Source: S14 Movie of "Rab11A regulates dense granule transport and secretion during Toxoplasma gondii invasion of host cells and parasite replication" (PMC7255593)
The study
The authors ask what Rab11A, a protein known to control vesicle traffic in other eukaryotes, does in this single-celled parasite, both while it replicates inside host cells and while it is outside them. They compare parasites expressing normal or inactive Rab11A, using live imaging, fixed-cell staining and functional assays.

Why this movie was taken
It shows live extracellular parasites (outside host cells). They express normal (wild-type) Rab11A fused to mCherry, switched on with the inducer Shield-1. The single panel is greyscale; bright signal is taken to be mCherry-Rab11A, although the caption calls it red. Spinning-disk confocal imaging. The printed clock runs from 0 to 149 sec over 150 frames, about 1 s per frame; the caption gives 2 fps. No scale bar is visible in the supplied frames. The bright objects outside the parasites are not identified by the paper.

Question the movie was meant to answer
Where are Rab11A-positive vesicles in live extracellular parasites, and does their distribution change over time?

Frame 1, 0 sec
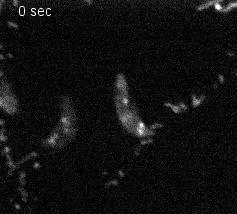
These are Toxoplasma tachyzoites, crescent-shaped and polarised cells. In this parasite the apical end carries the invasion apparatus and secretory organelles, and the Golgi lies just apical to the nucleus. Rab11A is a molecular switch: in other eukaryotes its GTP-bound form sits on vesicle membranes and recruits motors and tethers that carry cargo from the Golgi or recycling endosomes to the cell surface, while the GDP-bound form can be held in the cytosol. Shield-1 protects the mCherry-Rab11A fusion from degradation, so the parasites accumulate it. The movie asks where the Rab11A compartments lie outside a host cell, and whether they relocate.

At the start, the most complete parasite carries Rab11A in two forms: a weak signal throughout the cell body, probably cytosolic protein plus vesicles too small to resolve, and discrete bright foci, one partway along the body and the strongest cluster near the broader end, where two foci lie about a tenth of a cell length apart. Its fainter neighbour also concentrates Rab11A in a mid-body patch and near one end. The narrower tip of the brighter cell may be apical, which would put its main cluster basally, but no marker confirms this. Each focus could be a large compartment or several crowded vesicles. One frame cannot show transport. A third labelled body is cut off by the field edge and may be another parasite; the other bright material outside the cells is unidentified.

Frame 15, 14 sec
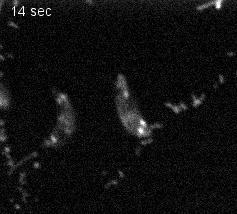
Rab11A compartments are mobile in the extracellular parasite, but not all alike. In the brighter tachyzoite, whose outline stays nearly still, the mid-body focus holds its place for about 7 seconds, then steps about a seventh of a cell length closer to the narrow tip by 9 seconds, through an intermediate position at 8, and afterwards only wobbles. If the cell is about 7 µm long, that step runs at roughly 0.5 µm/s. A pause followed by a quick step suggests a vesicle engaging a motor track. In Toxoplasma, actin and myosin F drive directed vesicle runs (PMC7880465), so a similar route is plausible, though one step could also be diffusion or a second vesicle entering the focal plane.

The two foci at the broad end stay distinct and move only slightly apart, so this end holds at least two compartments that drift or are loosely tethered; neither divides.

In the fainter neighbour, Rab11A signal fades mid-body and builds near the upper end, while the paired foci at the opposite end become one. That cell also changes posture, so tilting through the optical section could explain part of this redistribution.

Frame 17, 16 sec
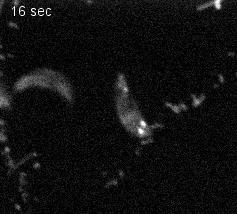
The fainter tachyzoite abruptly becomes motile. It holds its position until 15 seconds, then by 16 seconds has moved about two-thirds of a cell length and swung from upright to arched, counterclockwise along the curve of its own body. Its brighter neighbour and the surrounding material stay put, which argues against fluid flow. The path fits the onset of circular gliding, which is counterclockwise in Toxoplasma (PMC3906025), with actin and myosin A beneath the plasma membrane pulling surface adhesins rearward. A shift of this size in one second would be about 4 to 5 µm/s for a 7 µm cell, fast for this parasite, so rotation of the body may contribute. A single jump could also be a flip or pivot, so later positions must decide. If it is gliding, the upper end leads and is probably apical.

This cell's Rab11A foci give way to an even signal. Vesicles are unlikely to have dispersed within a second; motion during the exposure or a new focal plane probably hides them. The earlier posture change may have been a prelude to this movement.

In the stationary parasite, the focus on the narrow side takes another small step toward the tip at 15 seconds, slightly under a tenth of a cell length, while the paired broad-end foci hardly change.

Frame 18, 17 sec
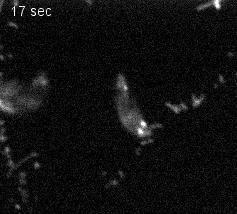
The fainter tachyzoite keeps moving, so the jump at 16 seconds began a real bout of motility rather than a single flip. Within one second it vacates the far arm of its arch and shifts roughly another half cell length toward the field edge. The simple circular glide I proposed is now less secure: a circling crescent should keep bending the same way, yet the signal now forms a blurred, upward-opening curve with a separate patch that may be its trailing end. Rolling about the long axis, as in helical gliding, could reverse the apparent curvature, and so could lifting or twirling out of the optical section.

This cell's Rab11A pattern cannot be read as trafficking while it moves. The bright streak at the edge may belong to another labelled object already there at 16 seconds, so I would not call it apical accumulation.

In the stationary parasite, the paired broad-end foci and the focus nearer the narrow tip hold position, so these compartments are not in rapid transport over this second.

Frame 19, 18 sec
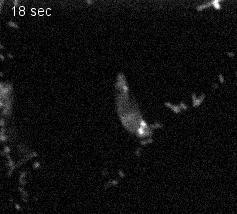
The motile tachyzoite has now almost left view, which favours sustained locomotion over a single flip. Its trailing arm is gone, and the labelled signal that remains against the field edge cannot all belong to it, because another labelled body has sat there since the start of the movie. A very faint patch now appears farther down the same edge, over material that has not moved. It may be the out-of-focus front of the cell bending downward, which would keep it on a counterclockwise curve. With so little of the cell visible, its speed over this second cannot be measured, and circular and helical gliding cannot be told apart.

In the stationary parasite, the paired broad-end Rab11A foci are more closely joined by signal but remain two. They may have moved closer or shifted in depth; one frame cannot establish vesicle fusion. The focus near the narrow tip stays in place.

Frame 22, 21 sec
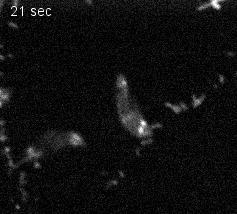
A motile tachyzoite swings back into view, descending by 19 seconds and pointing toward the stationary parasite by 21. It was hidden only briefly, so this is probably the cell that left: moving away, down and back traces a counterclockwise loop, which revives circular gliding, the direction Toxoplasma is known to circle (PMC3906025). A second parasite entering cannot be excluded. Its compact profile at 20 seconds suggests it tilted or pivoted, so the path is not a simple flat circle. The labelled body at the field edge remains while this cell is fully visible, confirming that the two are separate.

Rab11A is concentrated at the leading end at 19 and 21 seconds, probably the apical end, with another patch at the rear at 21. This could be apical vesicle accumulation, but tilt may contribute.

In the stationary parasite, the broad-end foci blend most strongly at 19 seconds and then part again, arguing against fusion. The focus near the narrow tip takes a further step of about a tenth of a cell length between 19 and 20 seconds and holds close to the tip. It has now moved tipward three times with pauses between, which fits intermittent transport better than one chance shift in depth.

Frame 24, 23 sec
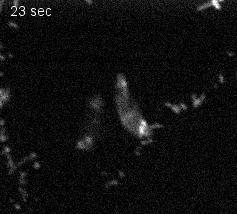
The motile tachyzoite keeps turning counterclockwise: it was heading toward its stationary neighbour at 21 seconds and stands upright beside it by 23, with its rear brought forward by most of a cell length. It again resembles the fainter parasite before its departure, upright with paired Rab11A foci at the lower end, so this is probably the same cell completing a loop in about 8 seconds. That strengthens circular gliding. Its short, blurred profile at 22 seconds suggests that it tilts or lifts while turning.

The rear Rab11A patch seen at 21 seconds leaves with the cell, exposing static material beneath, so most of it belonged to the parasite. By 23 seconds the trailing end carries the clearer foci and the leading end is dim, so the apical concentration I suggested was not stable; changing depth explains this swap more easily than vesicles crossing the cell in two seconds.

In the stationary parasite, Rab11A compartments remain essentially in place.

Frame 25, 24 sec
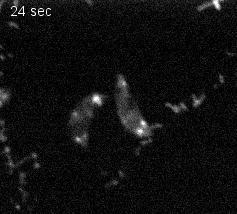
The motile tachyzoite has almost stopped advancing and appears to roll about its long axis. Both ends stay close to their positions at 23 seconds, while the dim body between them, which bowed slightly toward the stationary neighbour, now bulges away from it. A crescent-shaped cell would show this reversal if it rotated half a turn, as in the rolling step of helical gliding, but the lack of forward progress also fits a cell settling flat after its circle. The faint body at 23 seconds makes its earlier curvature uncertain.

The leading, probably apical, end now carries this cell's strongest Rab11A focus, where only a blurred patch lay one second ago. A compartment already there probably came into focus, so my statement that the apical concentration was not stable was too strong. A mid-body focus and the rear pair are also visible.

In the stationary parasite, the broad-end foci resolve again as two, further evidence against fusion.

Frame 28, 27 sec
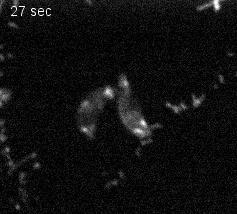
The motile tachyzoite resumes gliding, slowly and with the focus-rich apical end leading, so my suggestion that it was settling flat now looks unlikely. It advances roughly a fifth of its length in 3 seconds, picking up speed toward the end. If it is about 7 µm long, that is near 0.5 µm/s, well below its earlier bursts. The rear follows along the arched body, and the tip closes the gap to its neighbour. The arch now bends clockwise, opposite to the earlier loop, so after its apparent roll the cell is not simply repeating the circle.

Its apical, mid-body and rear Rab11A foci keep nearly the same spacing, so they are carried with the cell rather than transported within it. The apical focus, though slightly dimmer, persists, which favours a real anterior compartment, probably held near the secretory apparatus.

In the stationary parasite, one broad-end focus elongates by 25 seconds and stays so; it could be a tubule or two vesicles close together.

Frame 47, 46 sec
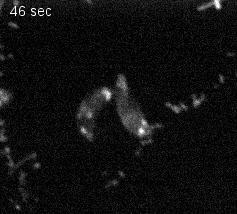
The motile tachyzoite stops: its arched outline and both ends stay almost in place for 19 seconds, its tip beside its neighbour. The short advance to 27 seconds was therefore not the start of a sustained glide, and I dismissed settling too early.

With the cell still, changes in Rab11A can be read more directly. The mid-body focus on the convex side holds to about 41 seconds and then weakens. A second focus appears on the concave side at 37 seconds, while the first is still there, and keeps its place to 46 seconds, when it is the stronger of the two. One vesicle therefore did not simply cross the cell; budding is possible, but a separate compartment entering the optical section is at least as likely. A third spot nearer the apex lasts only about 2 seconds around 40. The apical focus lengthens into two adjoining spots by 29 seconds and stays at the tip, so it is a persistent pool, perhaps several docked vesicles.

In the stationary parasite, the elongated broad-end focus becomes compact by about 37 seconds, favouring vesicles that crowd or overlap over a stable tubule.

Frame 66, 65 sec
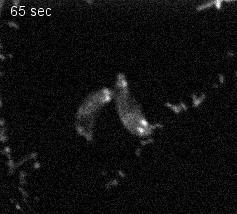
The formerly motile tachyzoite remains stopped, while its Rab11A compartments keep rearranging inside a nearly fixed outline. At 49 seconds it has distinct foci on both sides of the mid-body, and both fade by about 55. A faint focus then appears just behind the apical pool at 57 seconds and lies progressively farther back in each frame to 60, ending as a diffuse patch on the convex side of mid-body. If it is one compartment, it travelled rearward by about a quarter of the cell length in 3 seconds, near 0.6 µm/s for a 7 µm cell. That is within reach of motor transport, which runs both ways along this parasite (PMC7880465). A compact focus is back behind the apical pool at 62 seconds for a single frame, so vesicles may visit this site repeatedly; none is seen to join the pool. The pool itself persists as two closely spaced spots, favouring several vesicles.

The bright rear focus lasts to 63 seconds. At 64 it gives way to two weaker foci, one slightly ahead of its old place and one behind it, so it may have been several vesicles that are coming apart, or part of it left the focal plane.

In the stationary parasite, the paired broad-end foci become more equal in brightness but stay in place. The large labelled object at the field edge is gone by 62 seconds, so it may be another parasite that moved away.

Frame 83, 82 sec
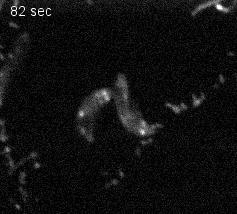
One Rab11A compartment creeps toward the apex inside the arched tachyzoite while the cell outline stays fixed. It emerges from the rear group at about 66 seconds, leaving another focus behind, brightens, and follows the convex edge to mid-body by 77 seconds, with little further advance by 82. It covers about a fifth of the cell length in 11 seconds, near 0.12 µm/s if the cell is 7 µm long. Because it can be followed through successive positions, it is a moving compartment rather than a flicker. However, motor-driven runs of other Toxoplasma vesicles average about 0.9 µm/s (PMC7880465), so this is not one uninterrupted run; stop-and-go transport along the cortex, or a slow roll of the cell, would fit better. The apical pool persists with a separate satellite focus just behind it from 69 to 76 seconds, and the creeping vesicle does not reach it.

In the stationary parasite, the focus near the narrow tip moves back toward mid-body between 66 and 68 seconds, seen partway at 67. It covers about a sixth of the cell length at roughly 0.6 µm/s, so a compartment that earlier stepped tipward can probably reverse. It then wobbles and sometimes looks streaked. One of the paired broad-end foci dims sharply by 82, probably leaving focus.

Another elongated, probably parasite-shaped cell emerges at the field edge from about 70 seconds, showing mostly diffuse Rab11A.

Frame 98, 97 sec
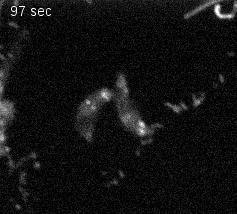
The convex-side Rab11A focus in the arched tachyzoite keeps moving toward the apex, but in stops and steps. It advances slightly by 85 seconds, stalls to 88, then lies farther forward at 89 and again at 90, a fifth of a cell length in 2 seconds, near 0.7 µm/s in a 7 µm cell. It slips partly back at 91 and then stays just ahead of mid-body. Intermediate positions make one moving vesicle likelier than one focus fading as another brightens, and the speed of the step suits motor transport. A weaker focus on the concave side goes the other way, drifting rearward by about a sixth of the cell length between 84 and 90 seconds. The two end up side by side. Opposite movement at the same time argues against the whole cell simply sliding through the optical section and suggests two-way transport, though rolling could still shift the two sides differently. The apical pool persists.

This cell's rear focus brightens at 83 to 87 seconds and is gone by 90, more likely a depth change than secretion.

In the stationary parasite, the dimmed broad-end focus recovers gradually, matching its partner again by about 94 seconds, which supports temporary loss of focus rather than disappearance. Another labelled body, possibly a parasite, enters at the field edge by 97.

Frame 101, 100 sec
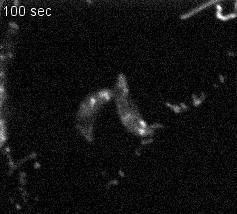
The two mid-body Rab11A foci in the arched tachyzoite converge into one, just behind the apical pool. They sit on opposite sides of the body at 97 seconds, lie closer together at 98, form a single elongated spot at 99 and a compact bright focus at 100. The cell outline holds still, so at least part of this is probably movement inside the cell: the foci shift forward by less than a tenth of a cell length, about 0.2 µm/s if the cell is 7 µm long. Two vesicles may have met and tethered or fused, but overlap in projection is equally possible, especially as this cell's earlier foci and its neighbour's pair have merged and separated. The apical pool spreads slightly without visible delivery.

The rounded labelled body at the field edge blurs almost in place by 99 seconds and is gone at 100, so it probably lifted out of the optical section. In the stationary parasite, the paired foci persist.

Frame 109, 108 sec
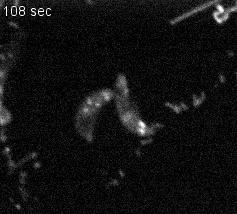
The arched tachyzoite's single Rab11A focus does not last, which weakens the idea that two vesicles had fused at 100 seconds. It remains bright and compact at 101 seconds, gives way to a streak running along the body by 103, and is replaced at 104 to 105 by a focus on the concave side with a weaker patch behind it. By 108 seconds two foci lie toward the convex side and one toward the concave side. At least three compartments therefore share this mid-body region, probably Golgi or endosome-derived vesicles jostling near the nucleus. The outline barely changes, but slight rolling could still bring different vesicles into the section. There is no clear net flow toward the apex: the apical pool dims around 103 to 104 seconds, then becomes compact again.

The stationary parasite keeps its paired foci. At the field edge, a rounded labelled body reappears by 105 seconds, consistent with the earlier one having left focus. An unidentified rod outside the cells slides lengthwise as its adjoining hook curls into a ring, possibly one flexible membrane strand.

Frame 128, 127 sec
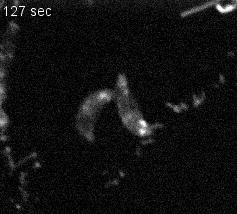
The arched tachyzoite's mid-body Rab11A foci blur into a diffuse signal, leaving the anterior pool as its most distinct compartment, while its outline barely changes. At 111 seconds a bright convex-side focus remains, and the concave-side focus seen at 108 is still present. It wobbles slightly toward the apical pool at 111 but is back by 112 to 113, so it is held near one place rather than delivered, and it fades by about 114 to 116. The convex-side focus blurs by 114 and leaves a diffuse patch by 118, with brief small foci again at 119 to 121. The apical pool broadens, then is compact again at 124 to 127 seconds. The share of the front half's Rab11A lying in this apical region changes little, from about 38 to 40 percent, so there is no sign of bulk delivery from mid-body; the foci more likely dispersed locally or left focus. The neighbour's foci stay bright, arguing against general bleaching.

The stationary parasite keeps its paired foci throughout, consistent with two tethered or slowly moving compartments. Outside the cells, the unidentified rod slowly withdraws as its attached loop reshapes, continuing the earlier movement.

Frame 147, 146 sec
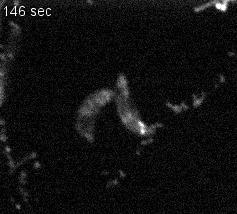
The arched tachyzoite loses its compact apical Rab11A focus, so the prominence I described at 127 seconds was temporary. The pool broadens by 130 seconds, stretches along the body by 136 with brief compact moments, and by 143 to 146 is a diffuse signal within a generally bright front half. Its peak falls by about a fifth, yet the apical region keeps the same share of the front half's Rab11A, so the protein spreads out locally rather than leaving the apex. Docked vesicles may have loosened, or Rab11A may have returned to the cytosol after fusion. With the outline unchanged, a small tilt or loss of focus is at least as likely, and no fusion is visible. A small focus also sits on the convex edge behind mid-body from 135 to 138 seconds and then vanishes, so some vesicles still lie toward the rear. The darker zone behind mid-body may be the nucleus excluding Rab11A, which would fit the apical end I assigned.

In the stationary parasite, the paired broad-end foci become bridged into an elongated streak by 143 seconds but keep two separate peaks, so crowding is likelier than fusion. The rounded labelled body at the field edge leaves between 140 and 143 seconds, and the unidentified rod outside the cells keeps withdrawing as its loop reshapes.

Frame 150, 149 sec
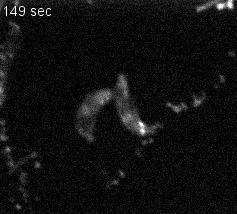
The arched tachyzoite stays stopped and keeps Rab11A as a mostly diffuse signal in its front half. Over these 3 seconds no compact apical focus re-forms; weak patches near the tip and mid-body barely exceed the flicker between frames. The signal has stayed diffuse since about 143 seconds, so this is not a momentary blur, but tilt, vesicle scatter and release to the cytosol remain indistinguishable.

In the stationary parasite, the broad-end foci stay bridged by signal to the end but keep two peaks. This supports crowded, probably tethered compartments over fusion.

Outside the cells, two bright spots at the base of the unidentified rod separate steadily as it withdraws.

Across the movie, Rab11A compartments do redistribute. Some are held for minutes near a cell end, one crept from the rear past mid-body over about half a minute, and others stepped within seconds, both toward and away from the apex. Two-way transport is therefore better supported than net apical delivery, and fusion or secretion was never directly seen.

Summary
Rab11A is a molecular switch that in other eukaryotes helps vesicles reach the cell surface. In these extracellular tachyzoites it occupies discrete compartments over a weaker, diffuse signal that is probably cytosolic protein plus unresolved vesicles. Two parasites behave differently. One stays still for 149 seconds and keeps two crowded foci at its broad end; they are bridged by signal at times but keep two peaks, so they are probably tethered compartments rather than fusing ones. A third focus in this cell steps toward the narrow tip at 7 to 9, 15 and 20 seconds, and what is probably the same one moves back at 66 to 68, at roughly 0.5 µm/s if the cell is 7 µm long. The other parasite starts moving at 15 to 16 seconds and largely leaves view by 18. What is probably the same cell returns by 19 to 23 seconds along a counterclockwise path, consistent with circular gliding, then appears to roll and advances briefly to about 27 seconds. It then stays put to the end, with Rab11A at its leading, probably apical, end and in shifting mid-body foci. One focus emerges from its rear group at about 66 seconds, creeps along the convex edge and lies just behind the apical pool at 100, half a cell length in about 35 seconds, near 0.1 µm/s on average. The apical pool is compact at 124 to 127 seconds and diffuse by 143.

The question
The movie answers this partly. Rab11A-positive compartments lie near the cell ends and around mid-body, and their distribution changes. The clearest evidence for location is at 46 seconds, when the arched parasite has apical, mid-body and rear foci; by 100 seconds the bright rear focus has gone and a focus that can be followed from near it lies behind the apical pool, and by 149 seconds the anterior signal is diffuse. Other foci move rearward, at 57 to 60 and 84 to 90 seconds, so movement is two-way. The stationary parasite's paired foci, present at 0, 18, 46, 100 and 149 seconds, show that some compartments hardly relocate. The movie does not establish net apical transport, fusion or secretion: it has one optical plane, no polarity marker, and foci that cannot always be matched between frames.

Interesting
1. The formerly motile parasite has a leading-end Rab11A pool from 24 seconds that stays strong for about a minute after it stops and later spreads out, while its still neighbour keeps its strongest foci at the broad end. In the paper's movie of a parasite invading a host cell, Rab11A also brightens at the leading tip. Apical Rab11A might accompany motility and relax slowly after arrest. Confidence is low: two cells, and tilt could contribute. Volumetric imaging with an apical marker, before and after calcium-triggered gliding, would test it.

2. In the arched cell, one focus moves forward along the convex side while another drifts rearward on the concave side at 84 to 90 seconds. The forward one averages about a tenth of the 0.9 µm/s reported for motor-driven Toxoplasma vesicles (PMC7880465), yet takes one quick step near that speed at 88 to 90. Rab11A vesicles may alternate between tethering and short two-way runs on actin. Confidence is moderate for movement, low for mechanism, because a slow roll could contribute. Tracking in three dimensions with actin disrupted or myosin F depleted would test it.

3. An unidentified rod outside the cells extends from about 77 to 108 seconds and has withdrawn by 149, while its adjoining loop reshapes. It could be a flexible membrane strand shed by or still attached to a parasite. Its motion is clear, its identity very uncertain. Staining for membrane and SAG1, with unlabelled parasites as a control, would help.

